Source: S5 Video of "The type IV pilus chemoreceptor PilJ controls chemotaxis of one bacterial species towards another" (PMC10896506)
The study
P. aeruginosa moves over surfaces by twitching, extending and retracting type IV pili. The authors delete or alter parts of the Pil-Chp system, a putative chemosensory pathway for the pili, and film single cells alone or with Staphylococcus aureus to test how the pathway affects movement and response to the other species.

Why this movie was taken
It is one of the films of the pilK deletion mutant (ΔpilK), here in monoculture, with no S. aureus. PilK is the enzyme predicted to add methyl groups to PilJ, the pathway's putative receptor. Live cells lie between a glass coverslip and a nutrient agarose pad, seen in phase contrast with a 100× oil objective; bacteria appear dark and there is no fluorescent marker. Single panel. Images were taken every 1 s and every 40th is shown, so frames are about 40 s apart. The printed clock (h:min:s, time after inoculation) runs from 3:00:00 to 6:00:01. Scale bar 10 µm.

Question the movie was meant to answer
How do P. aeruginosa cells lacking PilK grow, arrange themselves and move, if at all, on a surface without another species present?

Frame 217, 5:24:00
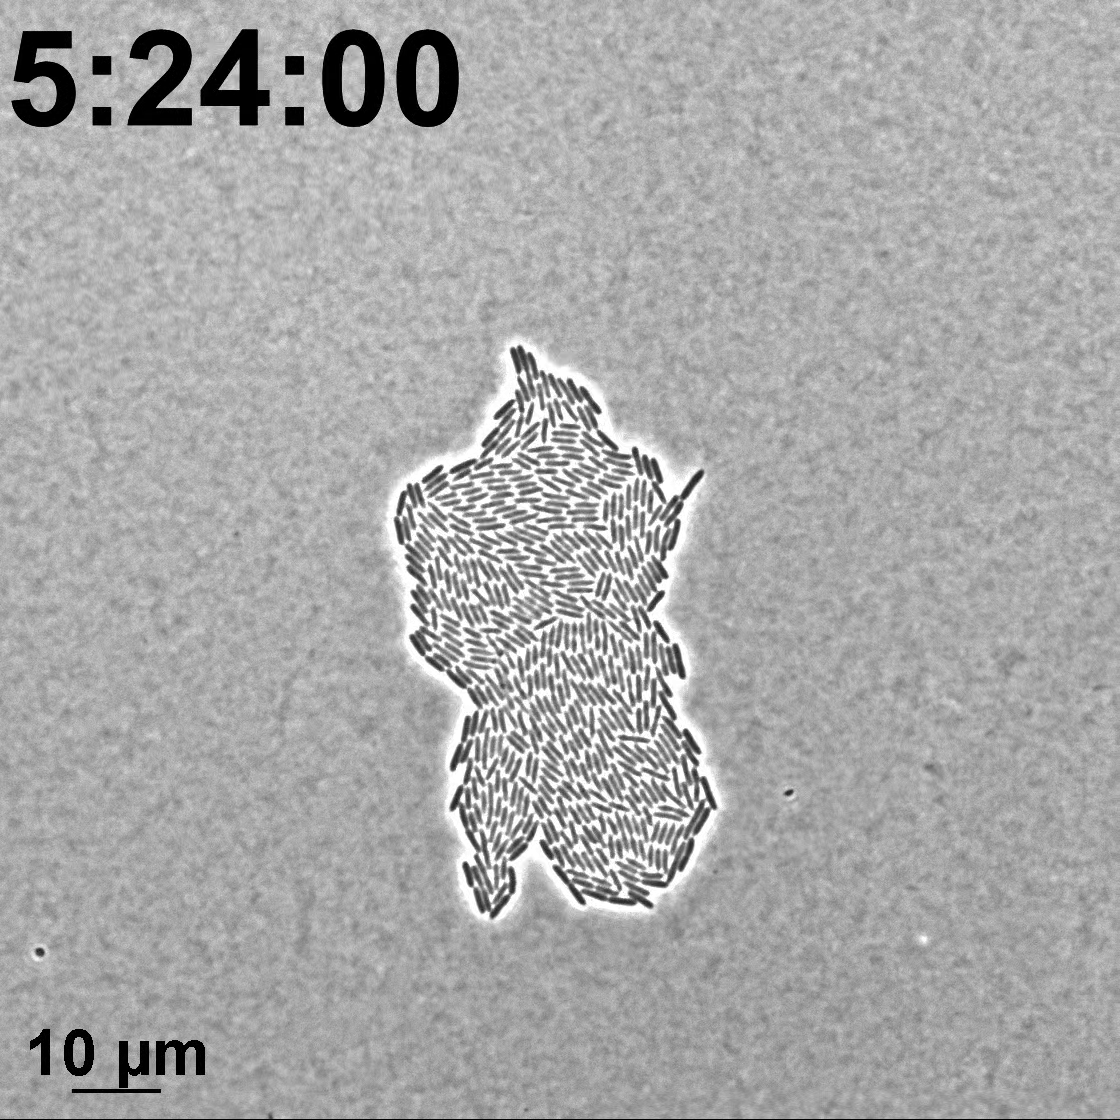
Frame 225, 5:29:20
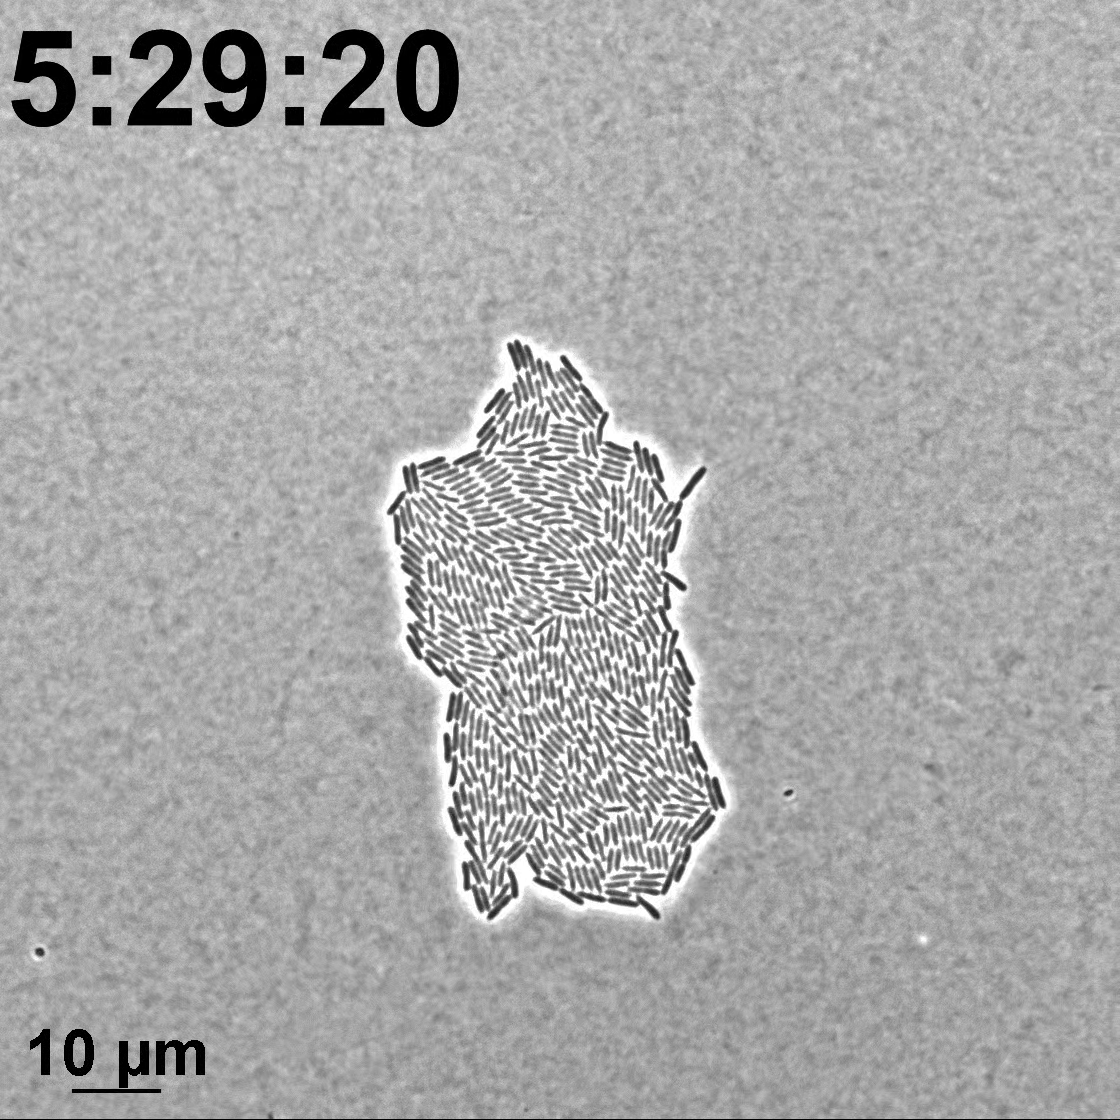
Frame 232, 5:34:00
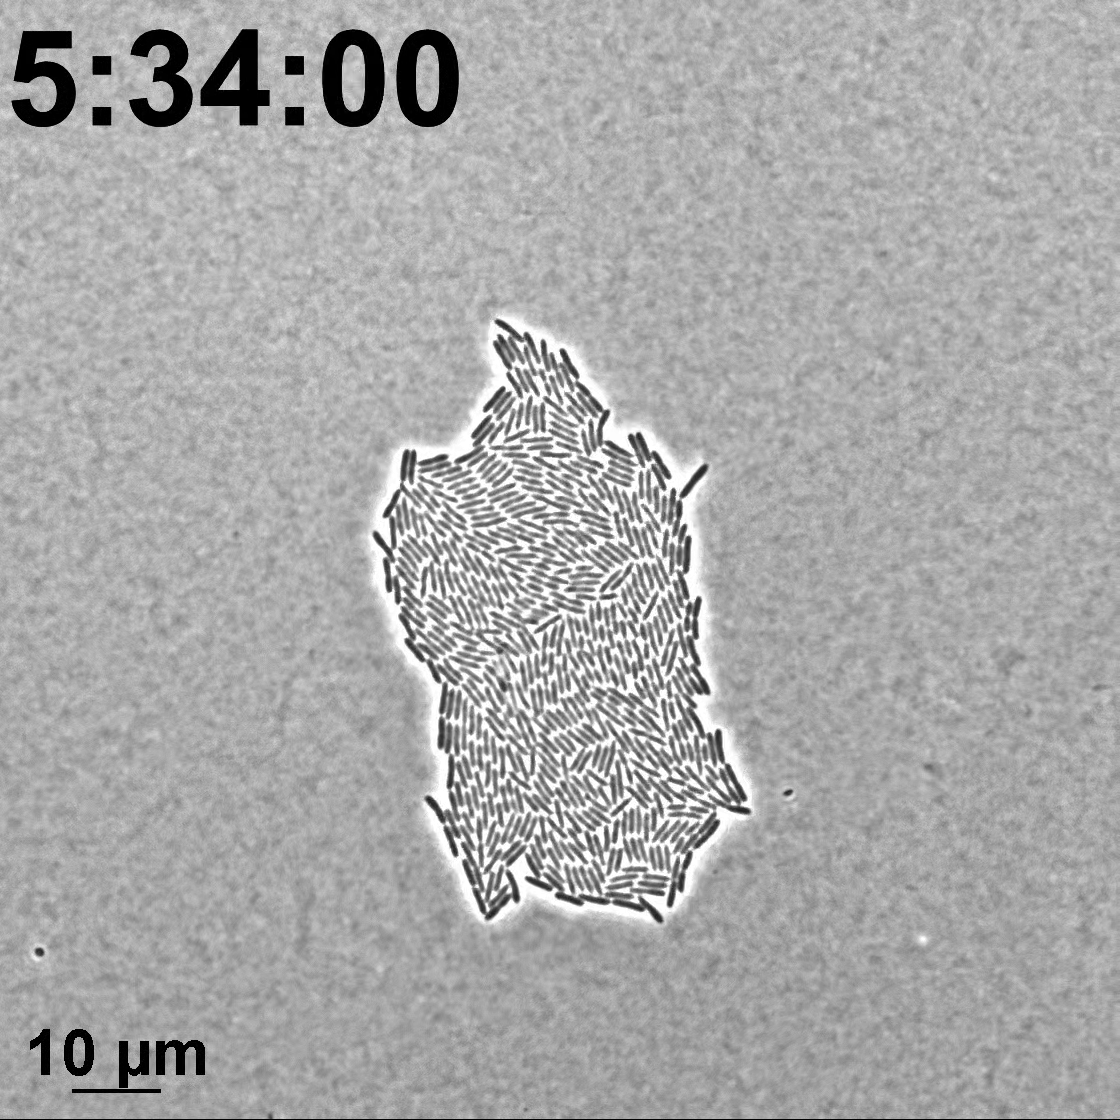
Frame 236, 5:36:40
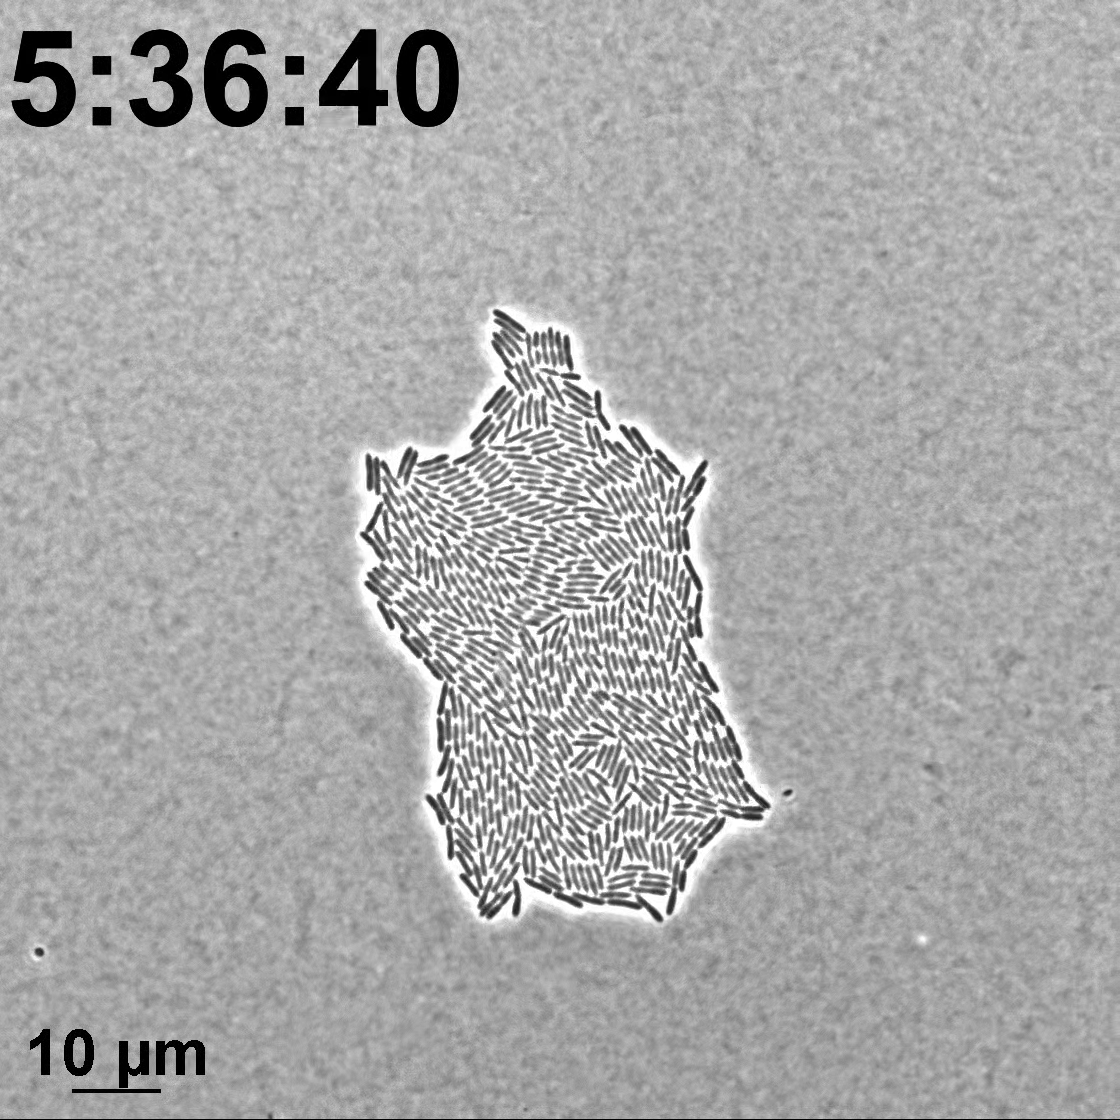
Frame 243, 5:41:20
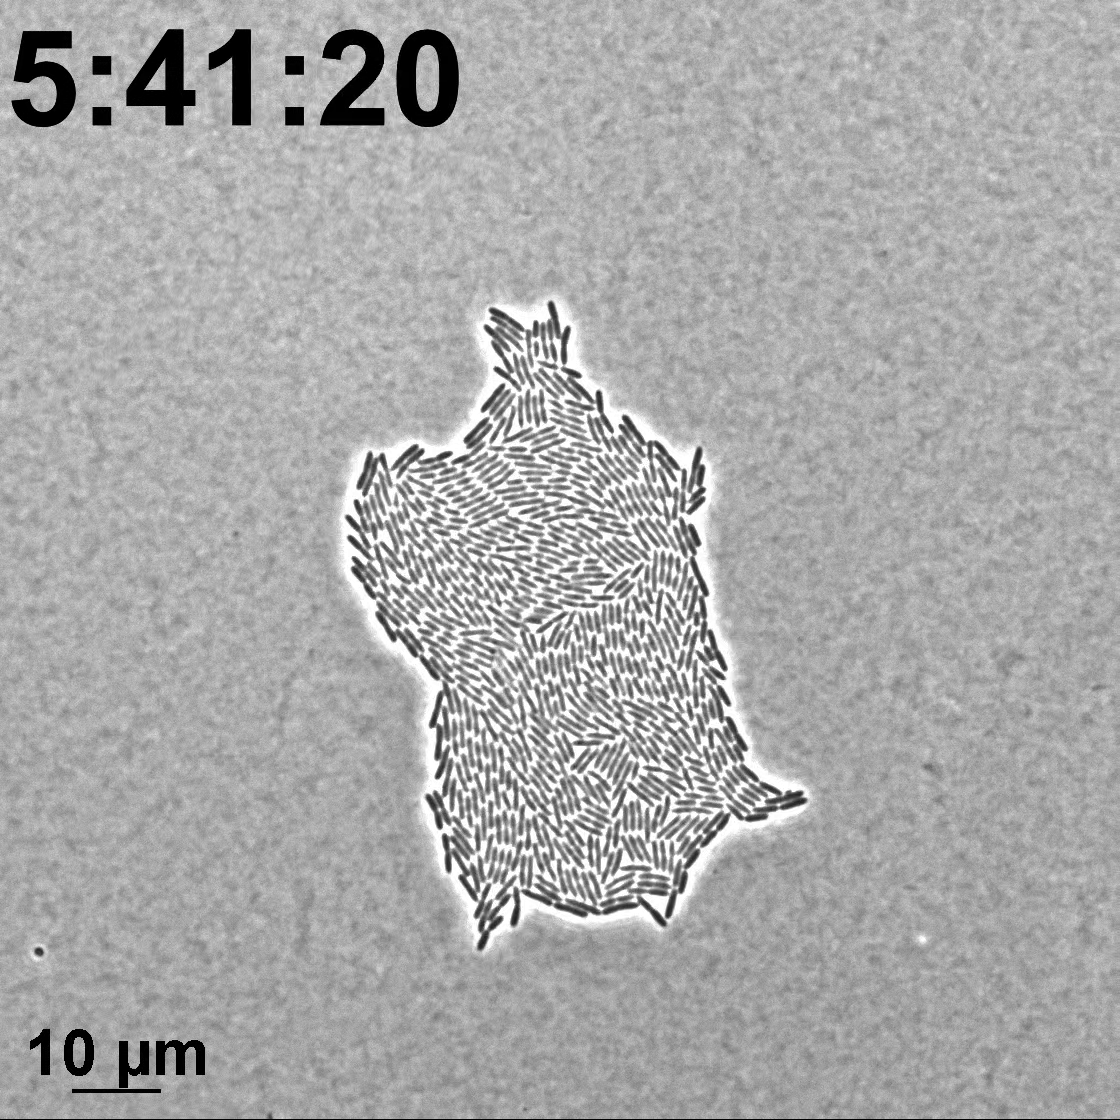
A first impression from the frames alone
The lower lobe's slender spur extends onto a pre-existing speck and stops there. The notes treat the 4 µm advance at 5:38:00-5:40:01 as growth pressure or pilus pulling and overlook a landmark. A small dark speck sits outside the raft from the first frame, shifting only with slow drift. From about 5:24 the lobe forms a corner at roughly the speck's level. At 5:36:40 the tip is about 3 µm from it. By 5:39:20 the leading rods have narrowed into a file that covers its position, and note 14 has the tip nearly stopping. The later prongs grow from the same place. Inference: the speck could hold the pad up and trap liquid, so capillary bridging or weaker confinement draws cells in, or pili could catch on it. Chance is a real alternative, because this is one event and the lobe was already advancing.

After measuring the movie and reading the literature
Colony spur runs past a speck, probably by chance
A finger of bacteria growing out of a colony reached a tiny pre-existing speck, lurched about 2 µm in that frame and slid on past it; because equal lurches happen elsewhere on the colony edge where no speck is visible, the meeting is probably chance.

The test that would settle this, a map of how often any swept point is met tip-on, failed in code, and no pilus mutant or seeded bead is filmed. Chance is therefore the most likely reading, not a demonstrated one.

The ΔpilK raft grows as a packed sheet between glass and agarose, and its outline throws out short files of rods. The first reader saw one spur head for a dark speck and proposed that it lands there and stops, because the speck holds liquid or gives pili a grip.

The meeting is real, once. The speck is about 1 µm long and fixed: it moves only 0.13 µm in 2.6 h relative to a second speck. The raft edge closes from 11.1 µm at frame 205 to 8.3 at 217 and 1.4 at 239, then reaches it at frame 240. In that interval the tip moves 2.4 µm, its quickest step of the approach, as the leading rods form a two-rod file.

The stop is not real. In the contact frame the tip is already 1.4 µm beyond the speck, which remains as a bump on a leading rod's flank. The tip then slows to about 0.3 µm/min, its pace before frame 217, and later runs 8.3 µm in under seven minutes across pad with no visible speck.

The jump does not need a speck. It ranks 26th of 4,511 local edge advances, and about 23 of the other 269 intervals contain one as large or larger. All nine others inspected show rods flipping or sliding outward onto empty pad. The paper's ΔpilK mover step peak near 1.6 µm at 40 s fits, though it comes from motile cells.

In four other films I judged five specks by eye: none arrested a spur. S7, the matching ΔpilK film, covers a speck with its flank while the tip passes below. S3 leaves one in a bay. S6 leaves a blob between prongs, and free cells touch a second speck and leave. In wild-type S1 a prong bends towards a speck, touches it and passes.

Against chance: the approach sped up over the last 7 µm, the tip's level swung towards the speck, the jump coincided with contact and was followed by slowing, and S1 offers one bend. These leave room for a brief capillary or pilus tug, whose mechanism is untested. I put chance at about 80%. The passages and figures I viewed in the paper do not treat specks (S5 Fig was not available to open), and the nearest paper opened concerns furrows.

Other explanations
1. Short-range capillary snap-in when the raft's liquid rim meets the speck's meniscus (about 11%). For: the fastest tip step is exactly at contact, then slowing. Against: equal steps without visible specks, no movement of the speck before contact, no jump seen at contact in S7. Untested: no liquid is imaged.
2. Pili catching on the speck (about 5%). For: the S1 prong bends towards a speck. Against: it passes it; the S3 speck is ignored; the speck is not displaced here. Untested: no pilus marker or pilA mutant is filmed.
3. Speck as obstacle or pinning point (about 3%). For: slowing after contact. Against: tip is already 1.4 µm past and keeps going.
4. Drift or splice artefact (about 1%). Against: drift measured with a second speck, no repeated frames.

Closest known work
Nearest opened: PMC5253354 (search passages only): P. aeruginosa twitching cells preferentially follow furrow edges. Same: physical surface features can steer these cells. Differs: continuous furrows rather than one speck, single cells rather than a packed raft; its reference list includes obstacles for bacterial surface motility.
Abstracts only, not opened: PMC6513619, colony fronts locally pinned by surface heterogeneities, whereas no pinning is seen here; PMC4690605, obstacles distorting T7 fronts; PMC4208374, mechanics of E. coli microcolonies under agarose, same geometry.
A search on movement towards particles (Myxococcus elasticotaxis) and two capillary searches returned nothing closer. Left as new: nothing established; only an untested possibility of a brief pull at contact.

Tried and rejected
Stop at speck: rejected, tip continues. Unusual jump: not supported, 26th of 4,511, though it is in the top 9% of intervals. Speck drawn in before contact: rejected. Three attempts at a null map and a numeric S7 gap track failed in code and are not used; the S7 statement rests on viewed frames. The blurred feature near (630,770) was viewed as a second landmark: a rod lies near it in f112-140 with no evident jump. The jump list is a mask measurement that can include rods filling edge notches; ten of its events, this one included, were inspected. Its 4,511 entries include many sub-micrometre edge fluctuations, so the per-interval count is the fairer comparison.

